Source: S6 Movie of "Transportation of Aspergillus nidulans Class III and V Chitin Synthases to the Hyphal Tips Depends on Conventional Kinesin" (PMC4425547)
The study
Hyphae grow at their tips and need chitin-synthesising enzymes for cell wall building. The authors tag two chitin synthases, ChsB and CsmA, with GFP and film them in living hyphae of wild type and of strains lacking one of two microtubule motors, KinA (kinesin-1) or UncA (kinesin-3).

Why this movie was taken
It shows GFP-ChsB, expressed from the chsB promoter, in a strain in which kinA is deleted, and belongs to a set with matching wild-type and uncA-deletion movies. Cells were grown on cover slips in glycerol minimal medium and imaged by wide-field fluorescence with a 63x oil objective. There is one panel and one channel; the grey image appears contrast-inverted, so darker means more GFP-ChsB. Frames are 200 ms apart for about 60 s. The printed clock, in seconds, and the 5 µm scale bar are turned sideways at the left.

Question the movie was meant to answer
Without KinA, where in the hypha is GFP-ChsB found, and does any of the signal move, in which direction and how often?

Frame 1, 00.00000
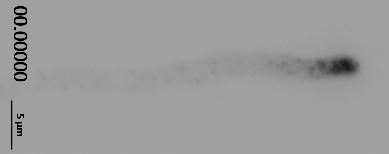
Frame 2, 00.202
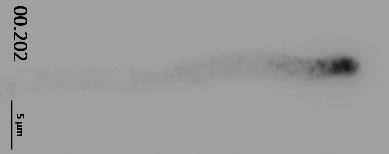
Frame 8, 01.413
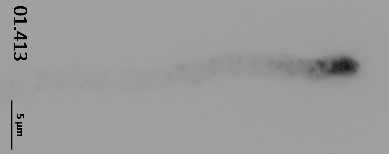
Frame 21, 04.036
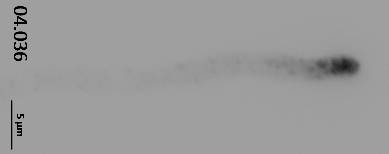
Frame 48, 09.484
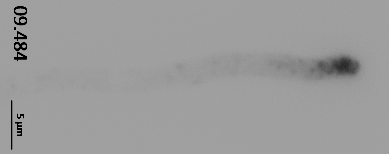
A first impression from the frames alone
Without KinA, ChsB reaches the apex but forms a long, set-back, multi-clump store instead of one compact apical spot or thin membrane cap. Seen: the densest GFP-ChsB fills about 3-4 µm, peaks about 1.5-1.7 µm behind the edge and contains several dense clumps throughout the minute. No separate compact spot or crescent at the extreme tip is resolved. The earlier comparison with the matching wild-type movie gave a peak about 1 µm back and a store about 2 µm long. Established: secretory vesicles normally concentrate at a Spitzenkörper, and kinesin-1 and myosin-V share vesicle transport to the apex. Inference: KinA may matter less for getting ChsB near the tip than for focusing carriers into one apical cluster, so vesicles would pile up in the subapical dome. A slow or paused tip could give the same broad store without any direct KinA effect.

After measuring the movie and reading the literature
Without kinesin-1, chitin synthase gathers behind the tip
In the one filmed fungal thread lacking the motor kinesin-1, a wall-building enzyme still gets close to the tip but peaks about one micrometre behind it instead of in a tight spot at the end, as the source paper already states and plots.

What cannot be tested here comes first: there is one hypha per genotype and protein apart from two wild-type ChsB hyphae, no KinA add-back, and no actin, myosin-V or vesicle marker. Cause and mechanism are therefore inferred.

Growing hyphae hold the chitin synthase ChsB in a small vesicle cluster, the Spitzenkörper, just under the tip. The first reader saw that without kinesin-1 (KinA) it becomes a long, set-back store of several clumps.

The setback is seen in 1 of 1 kinA-deleted ChsB hypha and 0 of 2 wild-type ones. Along the midline the maximum lies 1.15 µm behind a half-maximum edge, against 0.49 and 0.36 µm, without overlap. The one kinA-deleted CsmA hypha gives 1.24 µm. Enzyme still reaches the tip: 0.4 µm from the edge it is 72% of the maximum.

The rest is weaker. The mutant store is longer at half height (3.6 against 2.45 µm), but wild type ends near 3 µm, and for CsmA the wild-type store is the longer (4.9 against 3.1 µm). Averaged over the full width, lengths overlap, the fraction of signal in the first micrometre does not differ, and the last wild-type window peaks 1.3 µm back. Clumps are genuine but equally frequent and lasting in the wild-type hypha.

Bleaching does not move the mutant peak, and unclipped late wild-type frames keep theirs at 0.43 µm. Blur that brings wild-type side walls near the mutant's leaves its peak at 0.70-0.77 µm; heavier blur reaches 1.0-1.1 µm, but with too little texture. The wild-type tip advances only about 0.1 µm, as little as the mutant, so a one-minute pause alone is a poor explanation. Slow growth over longer times is not excluded. The two ChsB strains also differ at the chsB locus, although the uncA-deleted strain, which likewise lists no such change, keeps an apical spot in Fig 2.

The source paper states and plots the result: subapical accumulations and wider peaks about 1 µm behind the tip, with transport almost absent near the tip. It attributes this to KinA carrying the synthases and warns of misplaced dynein. Other papers I opened describe kinesin-1 and myosin-V sharing vesicle work.

Whether KinA separately focuses carriers is untested. One KinA-rigor panel with a compact spot fits the text's 'similar' poorly, but it is one hypha. The finding is already in the source paper.

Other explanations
1) Indirect effect through misplaced dynein: raised by the authors; untested here; about 35-40% as a contributor.
2) KinA as a separate focusing factor (the reader's idea): myosin-V can support growth without microtubule transport, but nothing here marks it; about 10-15%.
3) Strain background: the WT strain EB-5 carries alcA(p)-chsB at the chsB locus, whereas the ΔkinA ChsB strain has no such change listed (Table 1), so untagged ChsB supply may differ. Against: the ΔuncA strain also lists no alcA(p)-chsB yet shows an apical spot in Fig 2A, and CsmA S7 is set back with matching csmA constructs. S3 Fig shows ChsB detected in all three strains, with the P10/P100 balance looking shifted toward P100 in both mutants by eye. About 5%.
4) Slow or paused tip: S4 advances about 0.1 µm in the minute and still peaks 0.43 µm from the edge. A longer pause or slower mutant growth is not excluded; about 10% as sole cause.
5) Defocus or display: moderate matched blur falls short, heavy blur nearly mimics the distance but not the texture; about 5%.
6) Multi-clump store as a mutant feature: not supported, the one WT S4 hypha has equal counts and persistence.

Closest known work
Nearest: PMC4425547 (source, opened), same strain, protein, movie and conclusion. Left as new: only checks, namely that clumps are not specific in these two hyphae, that matched blur falls short, and that the near-still WT tip keeps its peak. No new biological claim.
PMC3237463 (opened by keyword): A. nidulans myosin-V supports growth without microtubule transport; KINA matters more than UNCA without myosin-V; no ChsB localization in the passages read.
PMC9802684 (opened by keyword): RabE vesicles are cargo of kinesin-1 and myosin-V and reach the tip in a kinA autoinhibition mutant; different allele and marker.
PMC10163080 (opened by keyword): later ChsB paper citing kinesin-1 delivery to the Spitzenkörper.
PMC12704382 (search abstract only): Botrytis vesicle pool shape varies between Spitzenkörper and crescent, related to elongation.
PMC5385943, PMC3252574 and PMC9213775 were not in the open collection, so were not read.

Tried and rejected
Width-averaged profiles: peak unstable and lengths overlapping, so core-line profiles were preferred; this choice favours the setback and is stated. Centroid and first-µm fraction across the width: no separation. Clump counts and persistence: no separation. Single-peak measure in ΔuncA S8: fails because of a punctum. Defocus as full cause: matched blur falls short. One minute of near-zero extension as cause: S4 argues against it. A lateral-edge reading in late S3 gave an implausible 1.45 µm on one side and was not used. One script stopped before its last measurements; they were rerun in a check.

